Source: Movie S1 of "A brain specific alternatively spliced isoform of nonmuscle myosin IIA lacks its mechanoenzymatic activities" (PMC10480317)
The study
The authors compare two forms of the human nonmuscle myosin IIA heavy chain, one without (IIA0) and one with (IIA2) a 21-amino-acid insert in loop 2, near the actin-binding region of the motor domain. Proteins are made in Sf9 insect cells and purified.

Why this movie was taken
It is the non-inserted form in an in vitro motility assay, a cell-free test. HMM IIA0, a shortened myosin lacking the filament-forming tail region, is fixed to a nitrocellulose-coated coverslip and treated with myosin light chain kinase to phosphorylate its regulatory light chains. Actin filaments labelled with rhodamine-phalloidin (red) are added in buffer with 1 mM ATP at 30 °C. Only actin is fluorescent; the myosin is not visible. Single panel, TIRF microscopy. The printed clock runs from 00:22 to 00:50, apparently min:s; the methods give 1 or 5 s between images, and about 29 distinct frames fit 1 s. Scale bar 10 µm.

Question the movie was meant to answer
What do actin filaments do on a surface coated with phosphorylated HMM IIA0, and if they change position, how fast?

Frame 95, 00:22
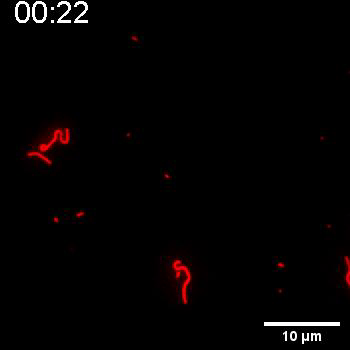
Each actin filament here lies on a bed of unseen motors, two-headed HMM IIA0 molecules stuck to the coverslip. In nonmuscle myosin II, phosphorylation of the regulatory light chains by myosin light chain kinase relieves the inhibitory interaction between the heads, letting them cycle on actin. An active head binds the filament, releases phosphate and swings its lever arm, then releases ADP and detaches when new ATP binds. Because myosin II heads step toward the barbed end but are fixed here, they should drive a filament with its pointed end leading. The test is whether IIA0 heads do this together, and how fast; other work shows nonmuscle IIA to be a slow motor, for example about 0.08–0.09 µm/s at 30 °C on tropomyosin-decorated actin (PMC3724804).

The surface has captured a few filaments of roughly 3–9 µm and several fragments near or below 1 µm. Two of the long ones are folded into hooks and hairpins under a micrometre in radius. Phalloidin-actin is stiff over about 10 µm or more, so thermal bending alone would rarely fold it this tightly. The lower filament shows where its hook came from: a second or two earlier it lay nearly straight, and its front curled over while its rear kept moving up. The heads are therefore already cycling and probably pushing the filament against a slow or held front.

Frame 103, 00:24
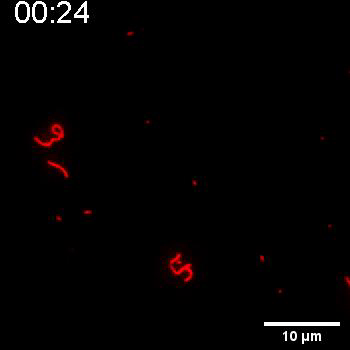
Phosphorylated IIA0 heads are evidently cycling and driving actin. The short filament beside the left-hand coil has slid lengthwise by about its own length, so its rear now lies near where its front was. The front, presumably the pointed end, advanced about 3 µm. The lower long filament's tail followed its bends at a similar pace while its front part recoiled. Bent front segments are probably meeting uneven or resisting attachments while heads behind keep pushing, which supports motor-driven folding over landing bent.

On the printed clock this is roughly 1.5 µm/s, well above the slow speeds I cited from other work; a 5 s frame interval would make it about 0.3 µm/s, so the absolute rate depends on the clock.

Fragments differ. One glides steadily at the same pace, two make uneven, changing-direction jumps that suggest weak tethering and diffusion, and three stay put, perhaps held by inactive heads. Those stationary ones exclude stage drift.

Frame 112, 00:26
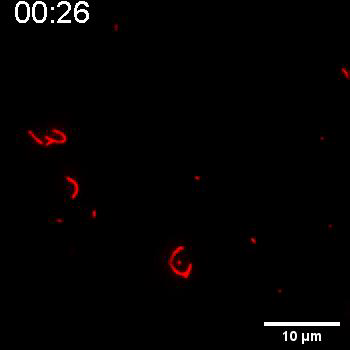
The IIA0 heads keep pushing at a steady pace. The short filament slid lengthwise another 3 µm or so in two equal steps, again about 1.5 µm/s on the printed clock, and its rear now sits where its front was. Its body followed the track its front laid down as the front swung into an arc, as expected when heads along the filament push it along its own axis and only the free tip wanders.

The lower long filament opened from tight serpentine folds into a broad C. Attachments holding the bends probably let go, and stored bending energy plus motor force straightened it. The upper coil also unwound and refolded, leaving a tight fold or possibly a break near its middle.

Two fragments travelled about 2–3 µm, while two others alternated pauses, pivots and short moves. One faint speck that had been jumping about rather than gliding vanished, probably detaching or bleaching, while the fixed specks stayed. Short filaments reach few heads, so contact can lapse, probably explaining their uneven motion.

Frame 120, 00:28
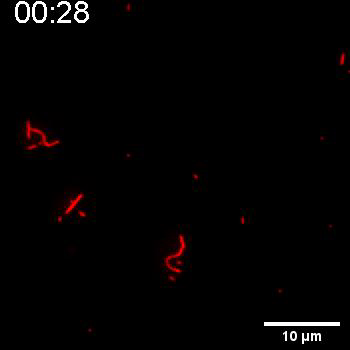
The IIA0 heads are still driving actin lengthwise, and the lower long filament now shows its polarity. Its upper end pushed about 2 µm beyond the C while its rear drew in around the bend by a similar amount, so that upper end leads and is presumably the pointed end. That is roughly 1 µm/s on the printed clock. The short filament kept nearer 1.5 µm/s: its front curled into a hook, then the whole filament sprang straight, probably as a resisting attachment released.

The upper coil has resolved into three pieces, so what I described as one refolding filament is now several, either severed by motor strain or overlapping from the start. A fragment also appeared beside the lower filament's tail. That filament kept nearly its full length of about 7 µm, so the fragment more likely lay against the bend than broke off.

One fragment glided about 3 µm, while another near the short filament mainly pivoted. Two faint specks appeared, probably short actin newly captured from solution.

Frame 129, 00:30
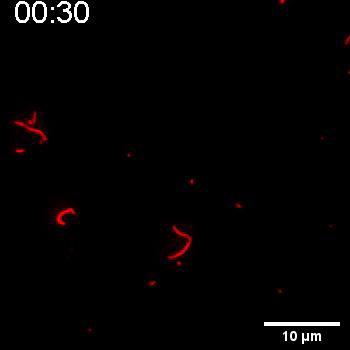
The IIA0 heads keep driving actin, and the lower long filament now shows how uneven resistance bends it. Its rear drew in about 3 µm along its track while its tip advanced only about 1.5 µm. The length held near 7 µm, so the excess went into a sharper bulge mid-filament, probably because heads pushed against a front held by slow or resisting attachments. The fragment inside its former bend stayed put as the filament withdrew, which supports its being a separate piece.

In the upper cluster, an unbroken filament of about 5 µm slid over 2 µm across its neighbour and emerged with its length intact, while that neighbour moved a different way. Independent polarity and overlap explain the former "coil" better than severing now, though earlier breakage remains possible.

The short filament's rear moved about 2.4 µm as its front curled into a C again. Most gliding filaments fall near 0.8–1.5 µm/s on the printed clock; five specks remained fixed.

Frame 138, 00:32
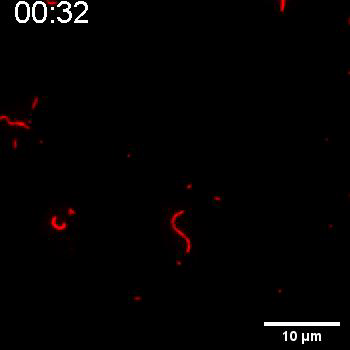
The IIA0 heads are still translocating actin, and the lower long filament now glides without obvious hindrance. Its leading tip advanced roughly 2.3 µm and its rear about 2.7 µm, nearly 1.3 µm/s on the printed clock. Its sharp bulge relaxed into an S as the body ran along its track, suggesting the resisting front attachments had let go.

The short left filament shows the opposite: its rear travelled about 2.5 µm around the arc while its front end stayed nearly in place, so motor push went into a tight loop. A piece of about 1 µm remained behind its tail. The filament still measures about 3 µm, as before, so this is probably the neighbouring fragment rather than a severed tail.

Two fragments glided about 3 µm in nearly equal steps, so even short actin can keep enough heads engaged for full speed. Another fragment, below the upper cluster, turned about 90° while its centre moved about 1.3 µm, roughly its own length. It probably glided slowly round a curve rather than pivoting on one spot, its short front free to swing between heads.

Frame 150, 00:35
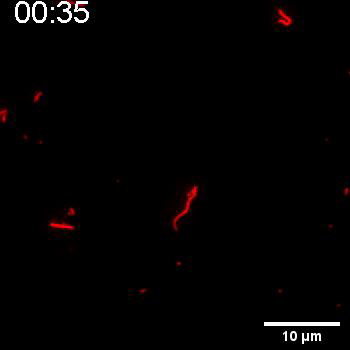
The IIA0 heads now show both sides of the same force: smooth transport where the front is free, buckling where it is not. The lower long filament slid about 4 µm with tip and rear keeping pace, near 1.3 µm/s on the printed clock. It ran into two fragments without stalling, so its thickened front is probably overlapping actin rather than new growth. One of those fragments had glided in at a similar speed.

The filament entering at the upper right slowed at its leading end while more length kept coming in behind, and it folded into a tight hairpin. This directly supports motors pushing against a held front as the source of the folds.

The short left filament opened from its loop to a straight 3 µm rod with little net travel. Release of an attachment and elastic recoil probably account for this more than gliding, and its unchanged length argues against severing. The upper-left filament slid mostly out of view.

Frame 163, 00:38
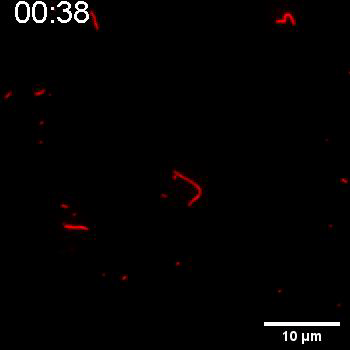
The IIA0 heads keep actin moving at the same pace, and their pull can turn a whole filament. The long filament's leading tip swung back through roughly a right angle or more, and its body followed round the bend. Tip and rear each advanced about 4 µm, near 1.4 µm/s on the printed clock, with length unchanged. A fragment left its thickened front and moved off alone, which confirms overlap rather than growth; the small fork at the tip may be the other fragment.

The short left filament shows release from resistance. It crept at about 0.25 µm/s, then sped up to nearly 1 µm/s while staying straight, so probably a few holding attachments let go. The neighbouring cluster sat still, then separated into two pieces, either overlapping fragments or one that broke.

The upper-right filament kept one end nearly fixed as its hairpin reopened into an arch, consistent with a persistent anchor. Two fragments glided almost 3 µm, while several specks stayed fixed.

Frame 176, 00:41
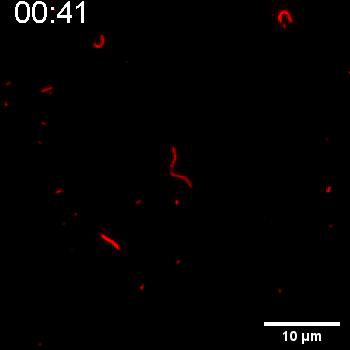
The IIA0 heads now give their cleanest sliding yet. The short left filament, creeping earlier, travels about 5 µm in three nearly equal steps, about 1.7 µm/s on the printed clock. It stays straight with front and rear keeping pace, which fits release of its holding attachments.

The long filament's tip advances about 3 µm. Its rear starts slowly, then speeds up, while a sharp kink forms behind the tip, so resistance probably varies along its length. The fork left as a separate fragment, supporting overlap.

Another filament, about 3 µm long, glides in from the top edge; it is not the upper-left one that left over the side edge. Its front slows and turns aside while its rear keeps coming, and the body curls into a hook, repeating the held-front buckling. The upper-right filament keeps changing its folds with little net travel, as if its front is still held.

At the far left, one short rod resolved into two specks. One slid off by nearly 2 µm while the other stayed almost in place, so they are on different footing with the motors. They could be overlapping fragments or halves of a broken one, and their motion does not decide between these.

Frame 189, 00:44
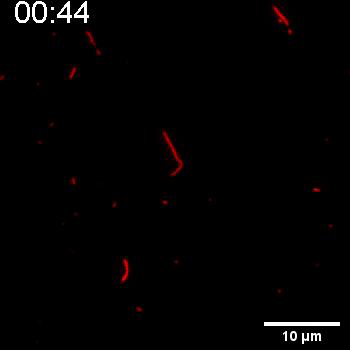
The IIA0 heads keep up their pace, and this interval mostly shows release of folds. The short left filament tracks a smooth curve for nearly 5 µm, front and rear together, about 1.6 µm/s on the printed clock. A rod of about 1.5 µm glides nearly as fast, so speed still shows no clear dependence on length.

The long filament's upper tip lags at first while the rear keeps coming, bulging the middle. The tip then speeds up and the front half straightens, probably as resisting attachments let go. The tip covers about 2.5 µm and the rear at least 3 µm, with length still near 7 µm.

Both upper filaments unfold into nearly straight shapes. Whatever held the upper-right one has at least partly let go. The upper-left newcomer followed its curled front through a U-turn and is now sliding back toward the edge it came from, as expected if the heads push the body after a wandering tip. Each has a speck at one end: possibly severed actin, a separate fragment, or, at the upper left, a stretch lifted out of the TIRF field. One central fragment jumps nearly 2 µm, then stalls, as expected with few heads in contact.

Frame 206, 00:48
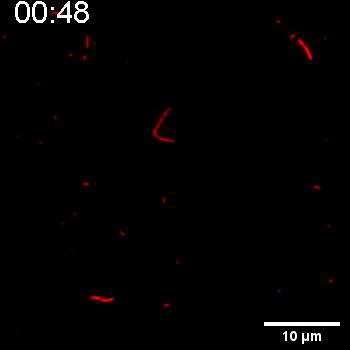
The IIA0 heads keep translocating actin at an undiminished pace, and the once-anchored upper-right filament is now free. Its front and rear each slide about 5.5 µm, near 1.4 µm/s on the printed clock, with length holding at about 3 µm. It leaves two nearly stationary specks behind, so the specks beside it earlier were probably separate actin it slid across, though earlier severing remains possible.

The long filament again buckles and recovers. Its tip creeps at about 0.6 µm/s while its rear comes in about twice as fast, throwing the middle into a zigzag. The tip then doubles its speed and the folds open into a V, with length still near 7 µm. Resistance near the front probably rose, then gave way.

The short left filament follows a curve at about 1.4 µm/s. The 1.5 µm rod reaches a speck cluster, curls briefly and emerges straight. One fragment glides 4 µm, while the one below the long filament pivots almost in place, probably on very few heads.

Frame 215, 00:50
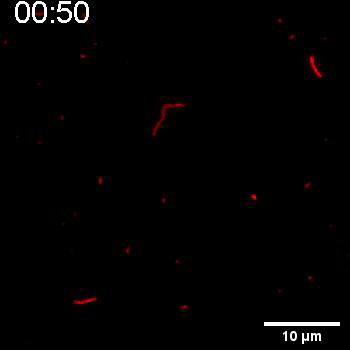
The phosphorylated IIA0 heads are still driving actin at full pace as the movie ends. The freed upper-right filament slides nearly 3 µm with front and rear together, about 1.4 µm/s on the printed clock; the short left filament covers a little over 2 µm, about 1.1 µm/s.

The long filament's rear follows its track round the old bend by about 3 µm. Its tip first keeps moving, then slows to about 0.7 µm/s, and the surplus sharpens into a corner behind it, so resistance has probably risen near the front again. Its length stays near 7 µm.

A bright fragment appears on empty surface and shifts only about 0.5 µm, probably newly captured actin with few working heads. Three other fragments glide near 1.2 µm/s.

Across the movie, unhindered filaments mostly slide lengthwise at roughly 1–1.7 µm/s by the clock, or 0.2–0.35 if frames are 5 s apart. The slower range comes closer to other work on IIA, though it is still above the 0.08–0.09 µm/s reported on tropomyosin-decorated actin (PMC3724804), so the timing needs checking.

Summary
Phosphorylated HMM IIA0 heads fixed to the glass bind actin, swing their lever arms and release on ATP. Because the heads cannot travel, their combined strokes slide each filament along its own axis, presumably pointed end first. Sliding was already under way before 00:22, when the long filament's rear advanced as its front folded, and by 00:28 its upper end was clearly leading. Its body followed the tip's track while its length stayed near 7 µm, so this was transport, not growth.

Resistance near the front probably decided much of each filament's shape. When the tip slowed, heads behind kept pushing and the filament buckled: the upper-right one made a hairpin at 00:35, and the long one kinked at 00:41. Straightening followed, probably as holding attachments let go. The short left filament then slid about 5 µm, straight, by 00:41, and the upper-right one slid freely by 00:48. Motion continued without obvious slowing to 00:50, while several specks stayed fixed, ruling out stage drift.

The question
Filaments slide lengthwise over the IIA0 surface, with pauses, turns and buckling. Unhindered ones move at roughly 1–1.7 µm/s on the printed clock. The movie clearly shows movement: 00:28 to 00:41 for the long filament, 00:38 to 00:41 and 00:41 to 00:50 for the short left one, and 00:44 to 00:50 for the upper-right one. It answers speed only partly. The clock advances one second per image, but 5 s frames would give about 0.2–0.35 µm/s. Full-length IIA0 in its companion movie glides at only about 0.1–0.25 µm/s on the same kind of clock, and other work gives 0.08–0.09 µm/s on tropomyosin-decorated actin (PMC3724804). Both make the longer interval likelier, but acquisition metadata are needed. In the companion HMM IIA2 movie filaments stay in place for the whole clock, so the sliding is not something any myosin-coated surface gives; a later paper likewise describes IIA2 as lacking measurable gliding (PMC13158602). Without unphosphorylated or ATP-free surfaces, dependence on phosphorylation or ATP is not shown here.

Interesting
1. Leading ends stall repeatedly, then release. The buckling is certain; its cause is not. Inactive or unphosphorylated heads could act as brakes; in the companion 1:1 mix of IIA0 and IIA2 HMM, filaments only creep or flex, as expected if heads that do not translocate hold back those that do. Spinning HMM with actin and ATP, or adding blocking actin, raises the motile fraction for muscle HMM (PMC6494787). Doing so here, or titrating unphosphorylated HMM, should change how often filaments buckle.

2. Some fragments of 1–1.5 µm or less glide about as fast as the 7 µm filament, while others pivot or stay fixed. A few heads may suffice for full speed, with patchy surface activity explaining the rest. I am moderately confident, since few were followed. Measuring speed against length at several HMM densities would test this.

3. Short actin specks become more numerous, by roughly half between 00:22–00:26 and 00:46–00:50. The exact count depends on how faint a speck is accepted, and the long filament dims about two-fold over that time, probably by bleaching, so late counts may be too low. Capture from solution, entry from outside the field, separation of overlapping pieces and motor-driven severing all remain possible. Washing out free actin, or mixing two actin labels, would help separate these.

